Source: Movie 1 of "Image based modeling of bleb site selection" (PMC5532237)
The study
The authors film Dictyostelium discoideum cells migrating towards cyclic-AMP underneath a thin agarose layer, which flattens them and resists their movement. They use the real cell outlines in a physical model to ask what determines where blebs (fast, pressure-driven bulges of membrane) form.

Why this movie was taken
The file has no descriptive caption, so its content is inferred. It most likely belongs to the experiments on Talin A, a protein linking the plasma membrane to the actin cortex. Those cells lack their own Talin A and B and express Talin A fused to mNeon. Fluorescence appears as a colour overlay, probably blue for low and yellow for high intensity, on a grey transmitted-light image. Some cells in view show no colour. The agarose concentration (0.7% or 2%) is unsure. The matching figure uses 30 time points at 2 frames per second; this movie has 30 frames, but its timing is not printed. There is no scale bar.

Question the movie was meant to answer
How is Talin A distributed around a migrating cell, and how does this relate to where the cell forms blebs?

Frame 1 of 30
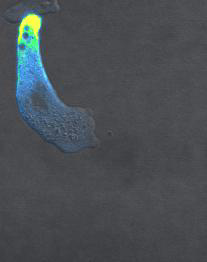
A Dictyostelium cell squeezed under agarose moves by pushing out its front, either through actin polymerisation or by blebbing. In a bleb, myosin-driven pressure tears the plasma membrane off the actin cortex, cytosol inflates the bare membrane, and a new cortex then assembles beneath it. Talin A helps pin membrane to cortex, so where it is scarce the membrane should detach more easily. Membrane curvature and tension should matter too, and the movie can test how these relate to Talin A.

This cell is already strongly polarised. Talin A-mNeon is heavily concentrated in the narrow tail, probably the contractile uropod, and runs forward along both flanks as a thin cortical rim that fades toward the broad end. That end, presumably the leading edge, is granular with a smoother, lobed margin and carries almost no cortical Talin A, so its membrane is probably the most weakly anchored. A single frame cannot say whether those lobes are blebs or actin-filled pseudopods; speed of expansion will help decide. The large dim area mid-cell is probably the nucleus, and the small round voids in the tail are probably vacuoles, both excluding the fusion protein. An unlabelled neighbour touches the tail, probably a cell not expressing detectable Talin A-mNeon.

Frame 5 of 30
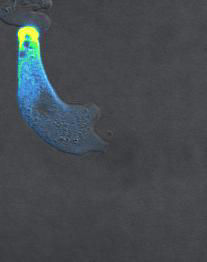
The cell is moving forward by pulling in its tail while its front splits into two protrusions. The Talin A-rich tail slides toward the cell body, and its vacuoles and the nucleus-like area shift forward with it. Myosin contraction at the rear probably drives this and helps pressurise the cytosol. Talin A stays capped on the rear as it retracts and blunts, so the gradient holds while the cell moves. The neighbour keeps up rather than being left behind: it still abuts the tail tip and has begun to push out a granule-free lobe there.

At the front, one flank draws out into a pointed projection and the other into a small, clear, rounded lobe. Both grow over successive frames rather than snapping out, which favours actin-driven pseudopods, though the rounded lobe could be a small bleb. The margin between them has drawn back slightly and become concave, and it has no visible Talin A rim. In other work on Dictyostelium under agarose, most blebs start at mildly concave membrane (PMC6375592), so this bay is a candidate, but no bleb has filled it yet.

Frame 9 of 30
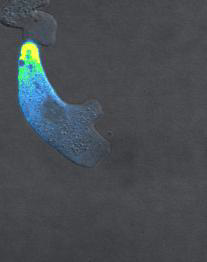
The cell broadens its front, partly by filling a small hollow fast enough to suggest a bleb. The outer flank first pushes forward more gradually, leaving a notch between itself and the pointed projection. That notch then fills within a single frame interval, merging the two into one rounded, granule-poor lobe. Speed, clear cytoplasm, concave starting membrane and lack of a visible Talin A rim all fit membrane peeling from a weakly anchored cortex. Without an actin marker, though, rapid actin-driven spreading remains possible.

The larger bay highlighted earlier is still open despite similarly low Talin A, so scarce Talin A alone does not dictate when or where the membrane advances. The smaller lobe beside it grows slowly and now contains granules, showing that bulk cytoplasm has entered it.

The tail keeps shortening and narrowing under its Talin A cap while the nucleus-like area moves forward, consistent with rear contraction. Behind it, the unlabelled neighbour extends a smooth, granule-free lobe alongside the retreating tail, possibly following it.

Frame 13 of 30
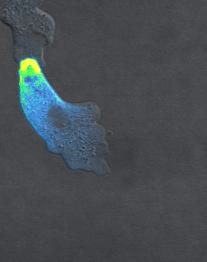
The cell is closing the large bay and turning its split front into a scalloped margin. The bay first becomes shallower, then its floor pushes out as a smooth, convex lobe within one frame interval, leaving a sharp notch beside the older small lobe. This abrupt filling fits a bleb at the previously concave site, although fast actin-driven spreading is not excluded. The delay suggests that low Talin A permits detachment but does not set its timing.

The outer flank becomes concave and then bulges quickly just where the Talin A rim fades, whereas the better-labelled stretches nearer the tail stay smooth. That is consistent with anchorage limiting where membrane can lift. No new lobe gains a visible Talin A rim.

The Talin A-capped tail continues to retract. A vacuole at its edge disappears in one interval, possibly a contractile vacuole emptying, while a void deeper in the tail becomes larger and clearer, as a filling vacuole might. The neighbour keeps up, with another granule-free zone extending alongside the tail ahead of its granular cytoplasm, perhaps a bleb.

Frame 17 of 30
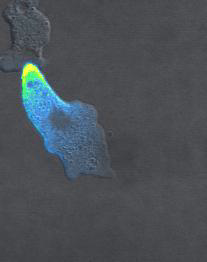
The cell is filling the hollows in its front, then starting a new protrusion on the outer flank. The notches between the leading lobes fill within about one frame interval with a clear zone, leaving a nearly straight edge that ends in a pointed corner. On the inner flank, a small bulge appears just as quickly in the concave stretch where the Talin A rim ends. Diffuse Talin A signal extends into it without outlining its margin, so this is more likely inflowing cytosol than new anchorage. Both sites fit blebbing at weakly held, concave membrane.

Where the outer flank meets the front, the corner then steps outward in two successive intervals, the second producing a distinct rounded lobe. This site has little Talin A but was not clearly concave, so curvature may not be the only trigger, and a bleb following a first push of another kind is possible.

The Talin A-capped tail retracts only slightly and tapers, probably still contracting, and keeps one obvious vacuole just ahead of its cap. The neighbour's granule-free lobe now spreads sideways past the tail, perhaps deflected by it.

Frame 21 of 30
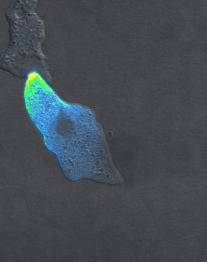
The cell is consolidating its recent bulges and concentrating its advance at the pointed corner of the front. That corner advances in small steps from one frame to the next with a granule-poor tip, which favours an actin-driven pseudopod. The tip is rounded and clear at first and only later tapers, however, so a small bleb may have contributed at the start. The scalloped margin that replaced the large bay smooths into a nearly straight side. On the outer flank the older bulge persists, with a shallower hollow ahead of it, and the recent shoulder lobe flattens, probably as new cortex supports it. The leading margin beside the corner turns shallowly concave, making it another possible bleb site.

Talin A now faintly edges part of the inner-flank bulge that previously had no rim, suggesting that membrane-cortex anchorage may be rebuilding as the body passes. Its brightest cap shrinks to the tail tip while strong signal spreads forward along the flanks. The retracting tail also loses its remaining obvious vacuole, by emptying or by moving out of focus.

Behind it, the neighbour's granules enter its formerly clear lobe, as expected when cytoplasm invades a bleb after its old cortex breaks down.

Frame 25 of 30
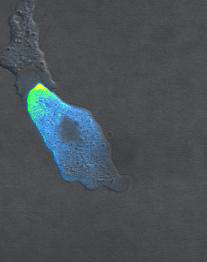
The cell fills the shallow hollow in its leading margin and widens its pointed corner into a blunt, granule-poor lobe. The hollow first becomes bumpy, then pushes out mostly within one frame interval and a little further in the next, leaving a scalloped edge. That again places rapid protrusion at concave membrane with little Talin A, in steps about as large as those that made the earlier shoulder lobe, so a bleb is as plausible here. The corner swells stepwise, and curved lines become distinct between its clear tip and the granular cytoplasm. They could be old cortex left behind by one or more small blebs, since blebs in Dictyostelium leave an actin scar (PMC7007555). Without an actin marker, folds or actin-driven growth remain possible.

The tail keeps shortening and closes on the nucleus-like area, which moves forward less than the tail tip does, as expected if rear contraction compresses the back of the cell. The brightest Talin A stays at the tapered tip, while strong signal now spans more of the blunter tail. The inner flank straightens, and its faint Talin A rim persists along the former bulge, supporting restored anchorage there.

The neighbour narrows and pushes a new granule-free zone around both sides of the retreating tail, so it is still following closely.

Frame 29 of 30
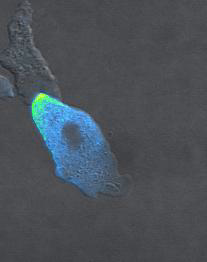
The cell shifts its advance from the corner lobe to the middle of its front. The scalloped margin first smooths to nearly straight, then a blunt point pushes out within one frame interval, as far as the earlier shoulder lobe moved in a single step, and then holds its position, leaving a notch beside the corner lobe. The abrupt advance and arrest resemble a bleb, while the pointed shape and nearly straight starting edge fit one less well, so bleb and pseudopod both remain open. The corner lobe advances little, and the curved lines behind its clear rim, possibly remnants of old cortex, persist.

Both flanks swell more slowly ahead of their stronger Talin A signal. A low shoulder on the inner flank creeps outward over several frames in front of the visible rim, and the outer flank flares slightly near the forward end of its rim. These slow changes do not have the sudden onset expected of a bleb.

As the tail retracts, the most intense Talin A cap shrinks further, while moderately strong signal extends forward along both flanks, mostly as a narrow edge band.

The dark area mid-cell briefly looks two-lobed, so it may combine the nucleus with a passing vacuole. The neighbour still follows, granules filling its clear zone, while a third cell with faint signal arrives beside it.

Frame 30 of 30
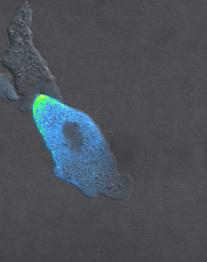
The cell consolidates its front rather than starting a clear new protrusion. Granules now occupy the base of the corner lobe, where the curved lines were, leaving a clear outer rim. If those lines were old cortex, this suggests that it is breaking down and letting bulk cytoplasm in, as after a bleb. The lobe's leading side also bulges slightly, while the sharp point beside it rounds off and the notch between them becomes shallower. The inner-flank shoulder persists without a bright Talin A rim, which still fades just behind it.

The Talin A-capped tail advances slightly, still probably contracting, and the neighbour's clear zone wraps further around it as the third cell follows.

Across the movie, Talin A stays at the rear and the fast bulges arise where it is scarce, often at concave membrane. Yet many weakly labelled stretches stayed quiet, so low anchorage probably permits blebbing while curvature, tension and pressure help choose the site. This remains a correlation in one cell.

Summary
Dictyostelium moves under agarose by contracting its rear, probably with myosin, and advancing its front through actin-driven pseudopods and pressure-driven blebs. Talin A helps pin membrane to cortex. Only frame numbers are certain; at 2 frames per second, the movie would last about 15 s.

At frame 1 the cell is long and polarised, with Talin A-mNeon capping the tail and fading forward along the flanks. The front splits by frame 5. A small notch fills abruptly by frame 9, and the larger bay fills by frame 13. By frame 17 more hollows have filled and bulges have appeared on both flanks. From frames 21 to 30 the pointed corner becomes a clear, rounded lobe with curved lines behind it. A hollow beside it fills by frame 25, and a point pushes out abruptly by frame 29, while the flanks swell slowly. The tail retracts further than the front advances, so the cell shortens by about a quarter and broadens while its outlined area changes little. The Talin A cap shrinks and dims, while signal strengthens through the body. A neighbour follows behind throughout.

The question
The movie answers this partly. Talin A distribution is clear: it is highest at the rear, continues as a rim along the flanks and is scarce at the leading margin (frames 1, 9, 17, 25 and 30). Bleb-like bulges arise at the front or where the flank rim fades, often from concave membrane (frames 9, 13, 17 and 25), and the well-labelled tail stays smooth. However, much weakly labelled margin stays quiet, the bay stayed open for several frames, and the shoulder lobe at frame 17 and the point at frame 29 did not start from clearly concave membrane. Low Talin A therefore looks permissive rather than decisive. The study's second movie shows another cell with the same rear-rich pattern and lobed, weakly labelled front, but a small bulge appears beside its brightest rear patch in the last frame. Other work found that cells lacking Talin A make fewer and smaller blebs, perhaps because they hold less pressure (PMC12699424), so Talin A may do more than restrain blebs locally. Without an actin marker, blebs are not proven, and these cells show only correlation.

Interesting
1. Talin A appears to redistribute as the tail shortens: the cap dims while the body brightens (frames 17 to 30). Talin A is thought to bind actin stretched by myosin (PMC6449030), so falling rear tension could release it to the cytosol. I am moderately confident of the change but not its cause; the shortening itself brings the gradient closer to the front, and cell thickness, focus or bleaching could contribute. Ratio imaging against a cytosolic marker, plus photoconverting tail Talin A, would test this.

2. The neighbour stays behind the tail and spreads granule-free zones around it (frames 5, 9, 25 and 30). It may be streaming toward cyclic-AMP from the leader, or using space where the leader lifted the agarose. The following is clear, its cause uncertain. Tracking pairs with adenylyl cyclase-null leaders would help separate these.

3. Tail vacuoles come and go one after another: one vanishes at the edge between frames 9 and 10, another grows clearer by frame 14 and is gone by about frame 20. Contractile vacuoles gather at the rear of migrating cells and have been proposed to release cyclic-AMP there (PMC9344532), which would link this to the follower. Confidence is low, because vacuoles could leave focus. A contractile-vacuole marker such as dajumin-GFP, imaged in three dimensions with a spectrally distinct Talin A tag, would show discharge.

